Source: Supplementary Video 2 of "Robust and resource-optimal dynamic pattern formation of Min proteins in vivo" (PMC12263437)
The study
The authors engineered E. coli (MG1655 background) so that levels of the cell-division regulators MinD and MinE can be changed, filmed MinD in the cells, and compared the films with reaction–diffusion models.

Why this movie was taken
It is an example of one elongated (filamentous) living cell, used when describing how MinD behaves in cells much longer than normal. Green is msfGFP fused to MinD; MinE is not shown. The upper part is the time-lapse of the cell on an agarose pad, by fluorescence microscopy (37 °C according to the methods). The lower strip is a still picture that does not change during the movie; white lines tie the two cell ends to its top and bottom edges. It appears to be the same cell, straightened and placed side by side at successive times. The printed clock runs from 00:00 to 02:00 (min:s), 61 frames, 2 s apart. Scale bar 5 µm. The exact strain, inducer dose, growth medium and whether cephalexin was used are not stated for this cell.

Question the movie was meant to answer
How is the GFP-MinD signal distributed along a long cell, and does this change with time?

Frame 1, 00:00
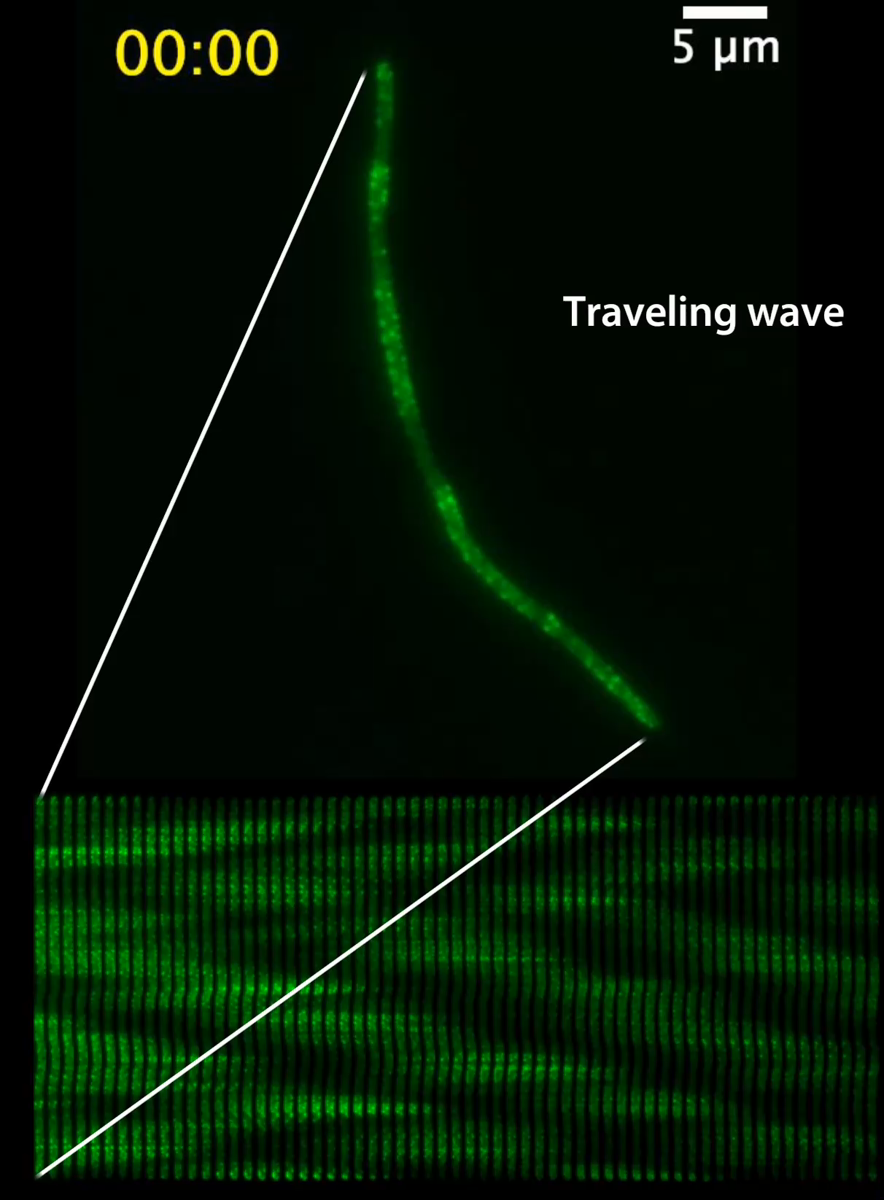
This is a single *E. coli* filament roughly 45 µm long, many times the usual few micrometres, with no visible constriction along it. The signal is msfGFP-MinD, an ATPase. From other work, MinD-ATP dimerises, binds the inner membrane cooperatively and recruits MinE, which triggers ATP hydrolysis and releases MinD. Released MinD diffuses through the cytoplasm, exchanges its nucleotide and rebinds elsewhere. In cells of normal length this cycle sends MinD from pole to pole; with MinC, it keeps the FtsZ ring away from the poles. A filament offers room for several MinD zones, so the experiment asks whether these stay in place, alternate or move, as the on-screen label "Traveling wave" proposes.

At 00:00 MinD is already patterned. Several MinD-rich zones of unequal length, from about 2 to 10 µm, alternate with poorer stretches, including a gap of about 4 µm near mid-cell. The zones are speckled, probably because membrane-bound MinD is clustered, while the dim, smoother gaps probably hold mostly cytosolic MinD. The zone beyond the mid-cell gap begins abruptly at a bright edge and fades toward the nearer pole. Such an edge could be where MinE is stripping MinD off, but MinE is unseen, and one frame cannot show motion or its direction.

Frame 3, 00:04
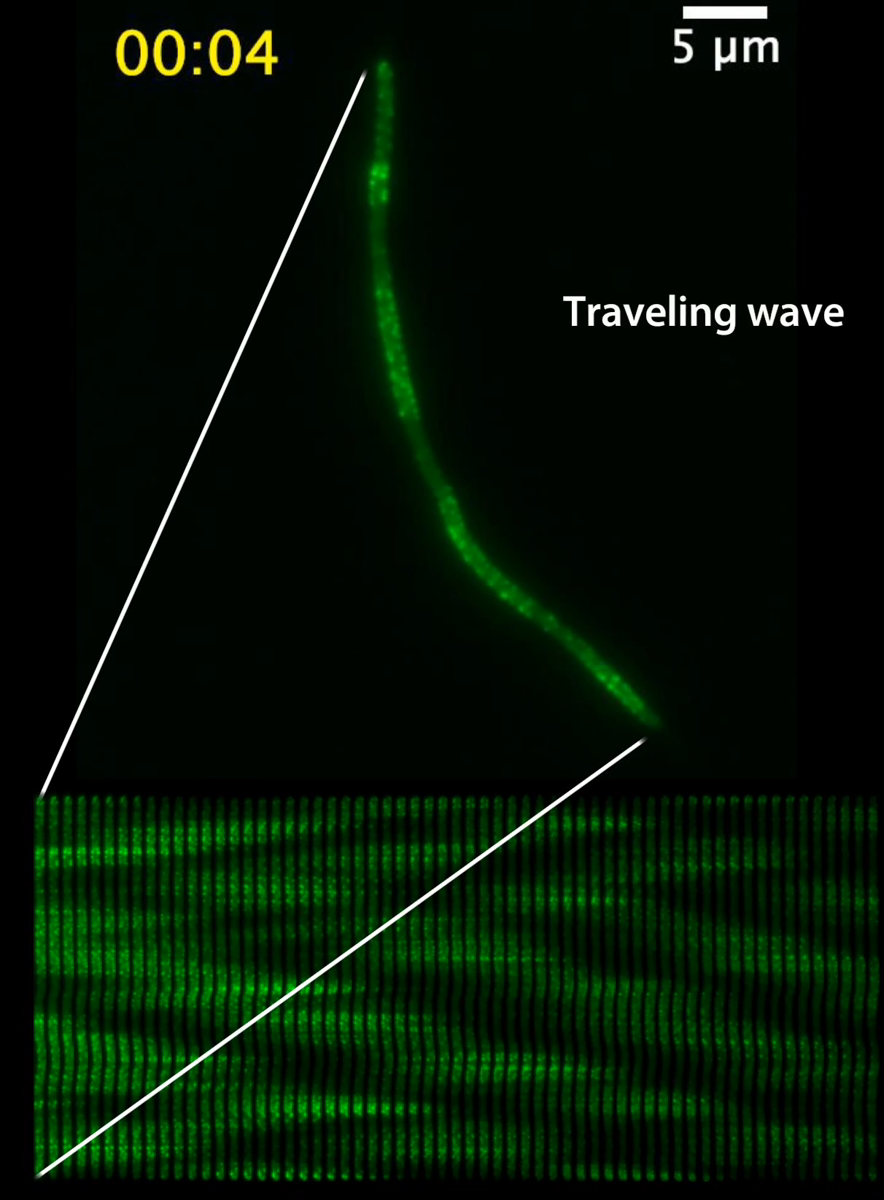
MinD is leaving the membrane at some places while holding or accumulating at others, so the pattern is being remodelled within 4 s. The clearest loss is at the abrupt edge beyond the mid-cell gap. Its bright MinD fades in both 2 s steps, leaving that end no brighter than the membrane behind it, which fits the earlier guess that MinE is stripping MinD there, though MinE remains unseen. The edge itself has barely moved, so this is not yet evidence of a travelling wave.

In the same half of the cell, MinD dims at a small cluster farther along and at the extreme pole, while the zone just short of that pole becomes more distinct. In the other half, the short zone nearest the opposite pole tightens and stands out more, with little shift. Synthesis or degradation would be too slow, and uniform bleaching would not sharpen some zones, so released MinD is probably rebinding elsewhere after diffusing through the cytoplasm.

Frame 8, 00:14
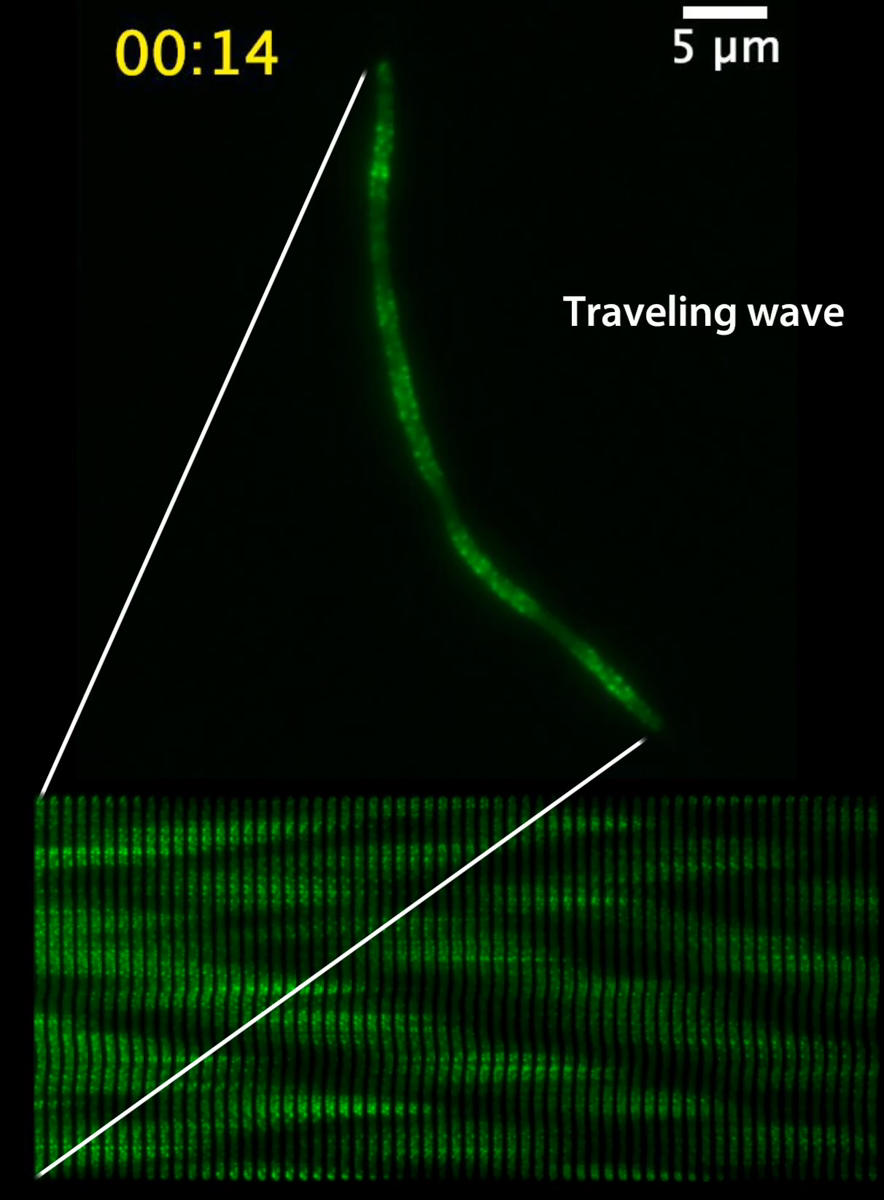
The mid-cell MinD gap is now travelling toward the pole beyond it, because MinD binds along one side of the gap and leaves along the other. The long zone before the gap has filled about 3-4 µm of formerly poor membrane, while the edge beyond it, stationary at 00:04, has retreated about 2 µm. The retreat is almost done by about 00:10, while filling starts by then and goes on through 00:14. The cell itself stays put, so the boundaries probably move by MinD attachment and release, with unseen MinE driving release, rather than by bound MinD sliding as a block.

The filament does not share one direction. The short zone near the opposite pole spreads about 2 µm toward its own pole. The long zone also begins to divide: MinD thins about 3 µm in from its trailing end, setting a short rear piece apart from the main part that is growing across mid-cell. Farther along, MinD loss opens a clearer second gap before the last zone. Neighbouring regions therefore appear to cycle out of step, probably coupled locally through diffusing MinD and MinE; this is travelling behaviour, but not yet a regular wave train.

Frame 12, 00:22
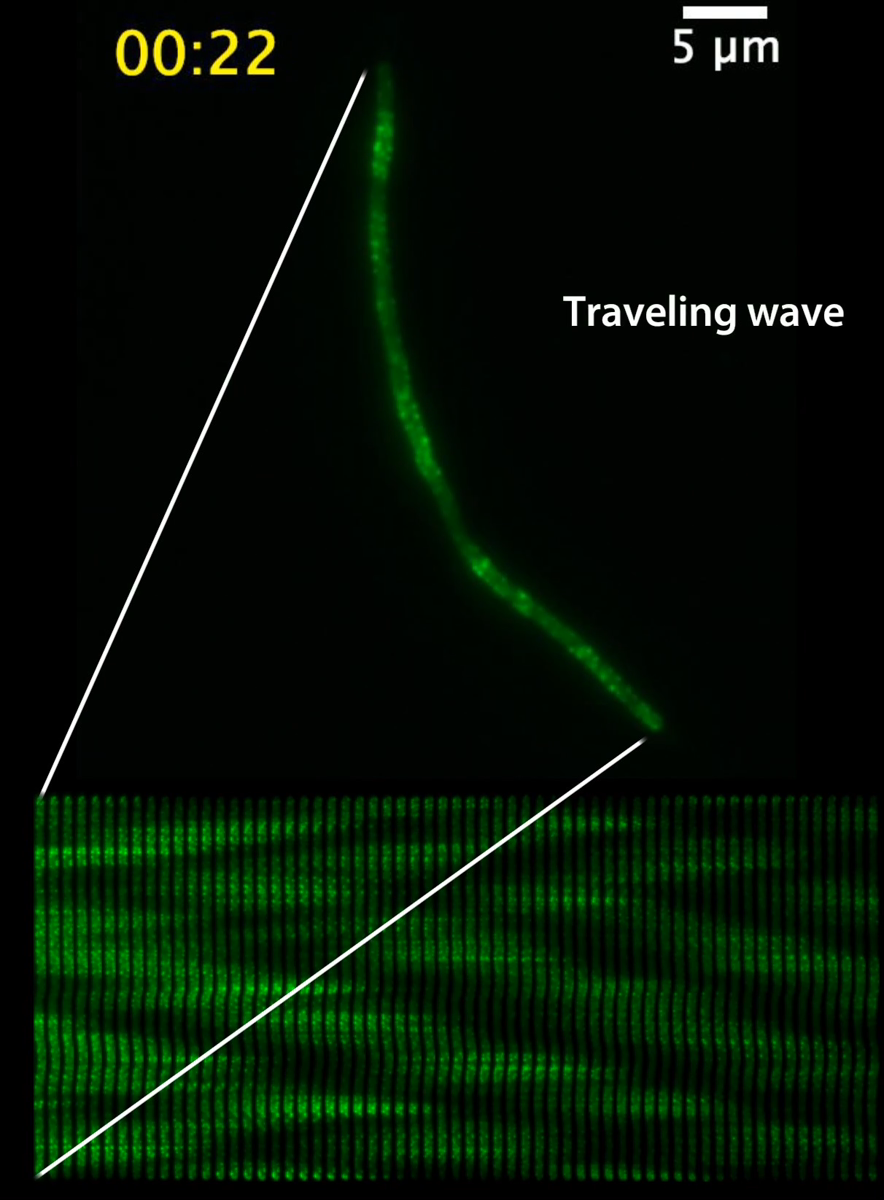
MinD is emptying and refilling different stretches of membrane at once. Within the poor stretch between the short zone near one pole and the long zone, MinD binds from about 00:18, and by 00:22 a moderately bright, speckled zone fills about 3 µm. It builds up within the gap while the rear piece splitting from the long zone dims, so this looks like local rebinding of cytosolic MinD more than an advancing front.

The long zone, now brightest near mid-cell, keeps its forward edge almost fixed, whereas the edge across the mid-cell gap retreats about 1.5 µm. The gap therefore widens by up to about 1 µm, to some 4-5 µm: release there is slightly outpacing binding, and the gap's two edges are not locked together.

Farther along, MinD partly fills the second gap and brightens at the extreme pole, while the last zone loses its bright core. MinD released nearby is a probable source, though these frames cannot trace individual molecules.

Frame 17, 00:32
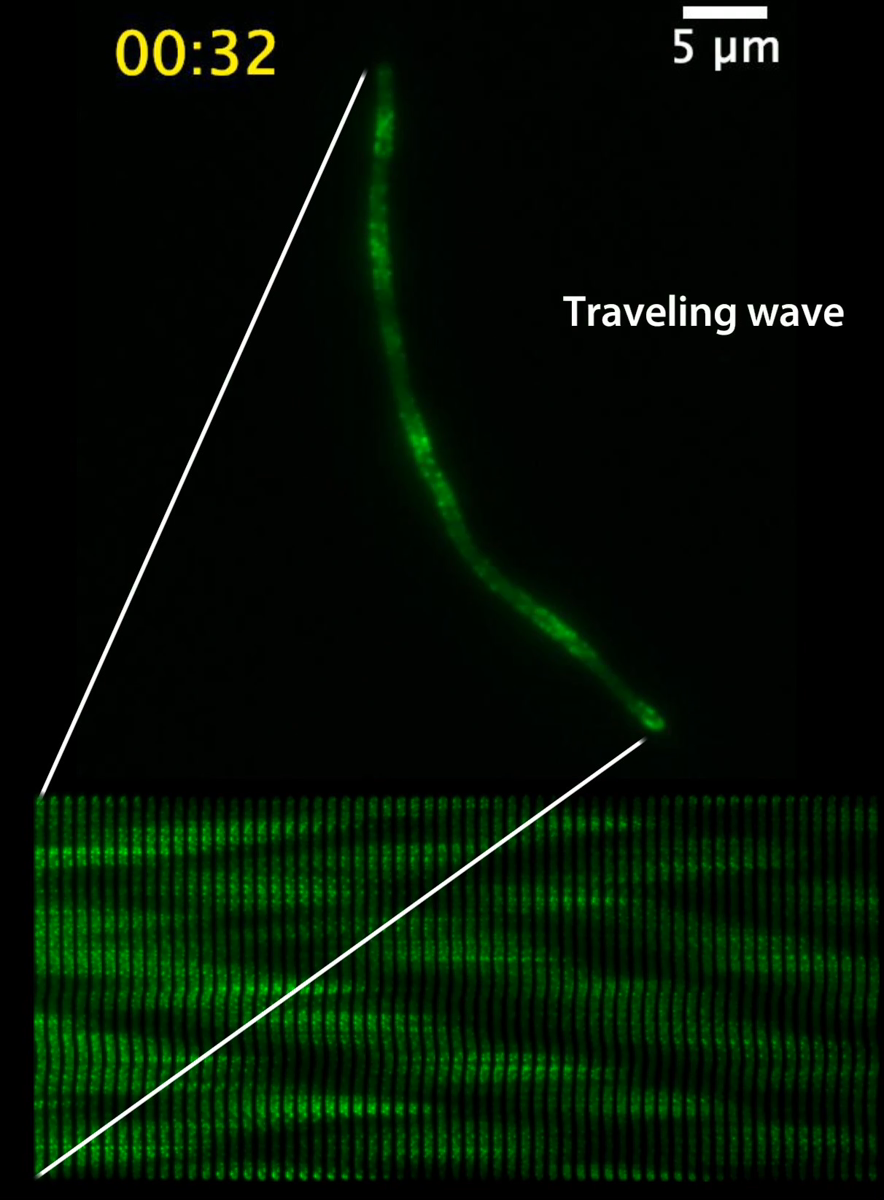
MinD is now exchanging between membrane zones in a coordinated way, and the mid-cell gap shifts toward the pole beyond it through binding at one edge and loss of a whole patch at the other. From about 00:26, MinD binds 2-3 µm ahead of the long zone while its trailing end loses about 2 µm, so the near edge advances at about 0.2-0.3 µm/s. Across the gap, the bright edge patch stays where it is and fades through 00:28-00:32. Once it is lost the far edge jumps about 3 µm, and the gap, fairly constant until then, widens by about 2 µm. The two edges thus move the same way but are still not locked together, as at 00:22.

Farther along, MinD fills the former second gap and builds one compact bright zone there, while release just beyond it opens a new gap before the pole, where MinD outlines a brightening cap. In the opposite half, the short zone loses MinD from its inner side and the neighbouring zone brightens; the gap between them widens by about 1 µm and shifts toward that pole. The two halves thus travel apart, leaving a widening, MinD-poor stretch between them; locally out-of-step MinE-driven release is the probable cause.

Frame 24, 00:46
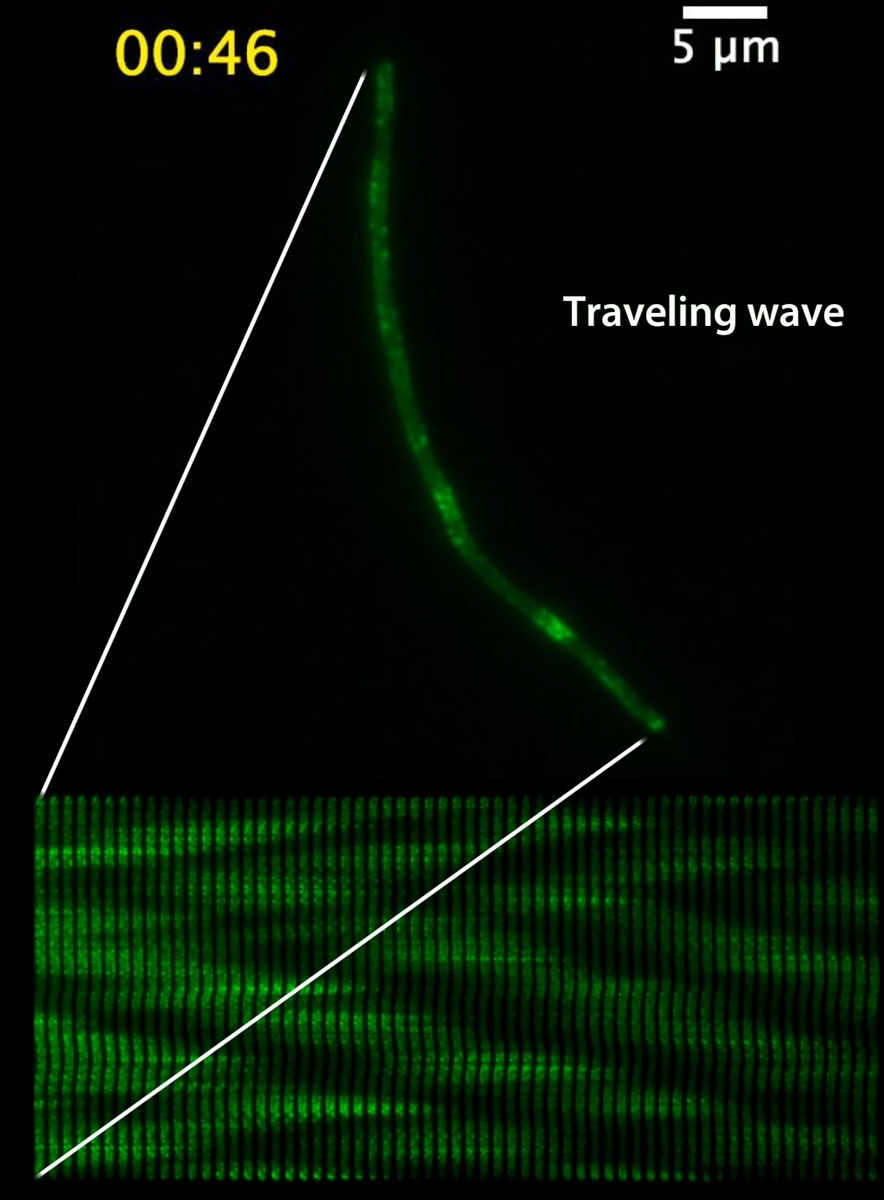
MinD is handing its zones forward by building a new patch ahead and dismantling the old one behind. Near mid-cell, the bright trailing core stays in place, shrinks to a band about 2 µm wide by 00:40-00:42 and is almost gone by 00:46, while MinD brightens into a new core 3-4 µm ahead. The wave thus advances in a step, supporting local release and rebinding over sliding of bound MinD.

Across the gap, the compact zone also shrinks, from about 5 to 2-3 µm, yet stays bright. MinD fills the membrane beyond it, and the polar cap dwindles to a small spot. Unseen MinE probably strips such zones from their edges, with some released MinD rebinding nearby.

In the opposite half, MinD makes the same handover toward the other pole. The zone nearest that pole spreads into it and leaves its inner side, and from about 00:38 MinD builds a new patch in the gap behind it, 3-4 µm ahead of the neighbouring zone's core, while that core fades. The poor stretch between the halves, widening at 00:32, is now refilling weakly, probably as a new zone nucleates. Bleaching may add to the general dimming.

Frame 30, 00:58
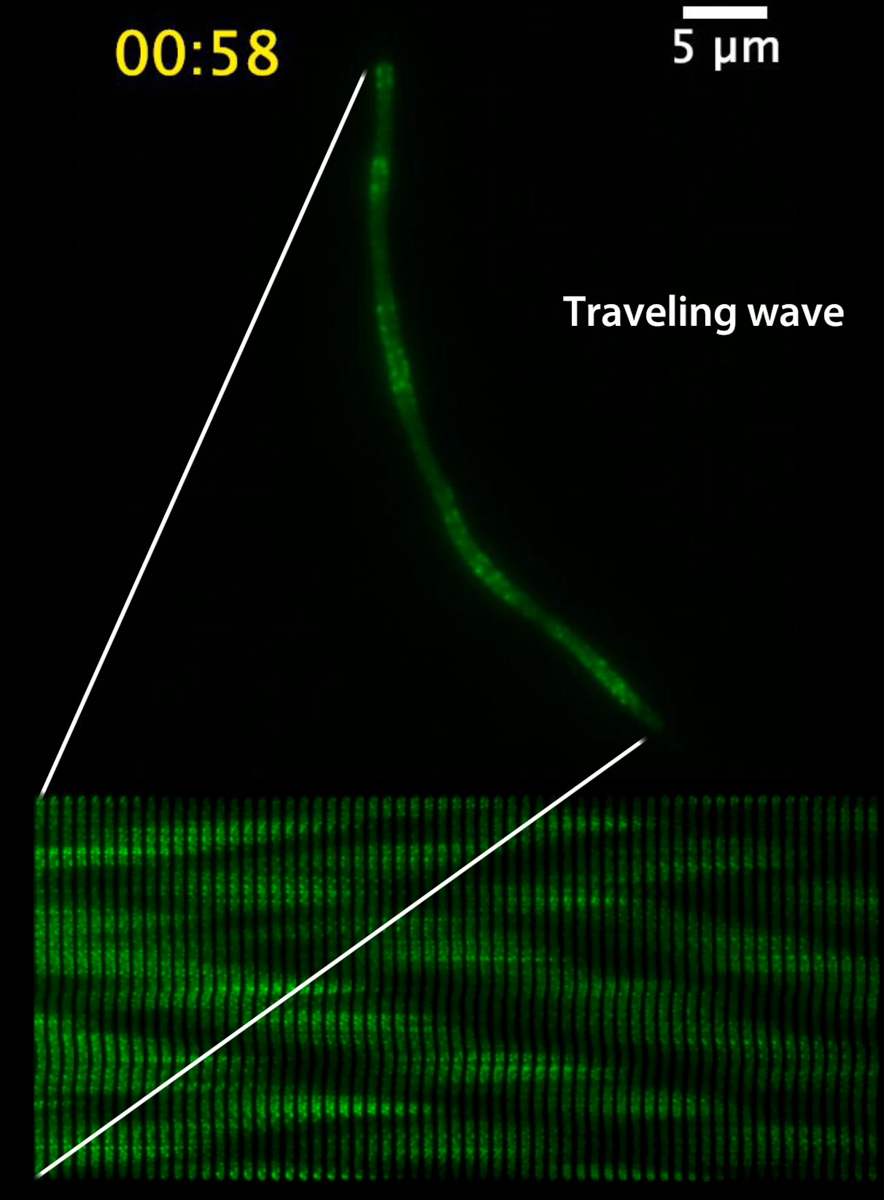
MinD again hands its zones forward, now at several sites. Just past mid-cell, MinD fills about 4 µm of the poor membrane ahead of the core while the core loses its rear, moving the brightest region forward 4-5 µm. The compact zone ahead shrinks to a spot by 00:54 and has almost gone by 00:58, as MinD builds a broader zone 4-5 µm closer to the pole. The polar spot also disappears, leaving that pole poor in MinD. Because each new patch forms before the old one is lost, unseen MinE probably finishes stripping the old site while released MinD rebinds ahead.

Weak refilling between the halves has become a distinct zone of 6-7 µm, centred about 5 µm from mid-cell on the side of the opposite half, supporting the nucleation guess at 00:46; a new gap opens between it and the departing core. In the opposite half, the handover begun by 00:46 finishes: MinD leaves what remained of the old zone, the patch ahead of it brightens and narrows to 2-3 µm, and the polar zone shrinks to a cap. The two halves therefore still travel apart, with a fresh zone arising between them.

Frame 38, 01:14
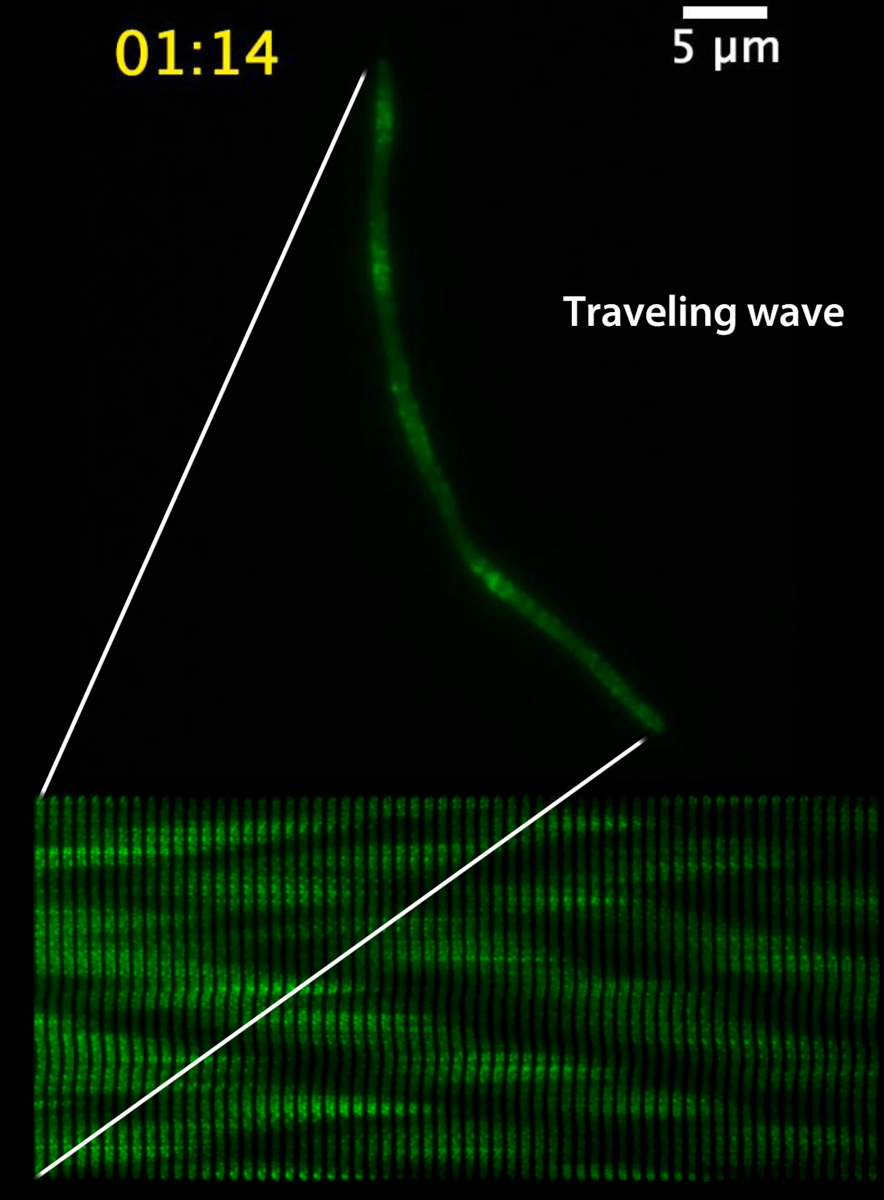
The fresh zone that arose between the two halves is now acting as a source, feeding MinD patterns toward both poles. From about 01:00 to 01:04, MinD binds along the membrane on its side toward the opposite half; by 01:06 this extension begins to separate. At 01:14 it is a distinct patch about 7 µm from the old core. Meanwhile MinD spreads to mid-cell and slightly past it, and the original core thins to a small spot. Release in the middle, probably by MinE accumulated in the oldest part of the zone, would split it this way, much as the long zone began to divide near the same place by 00:14.

In the opposite half, the patch is replaced by one about 3 µm nearer the pole as the polar cap empties. Beyond mid-cell, the core loses its rear and narrows from about 7 to 4 µm while staying bright. MinD ahead of it spreads into a dim, continuous stretch, and the previously poor pole refills. The arrangement recalls 00:26, with a mid-cell zone and two patches in the opposite half, more than any other earlier moment, so one cycle probably takes somewhat under 50 s.

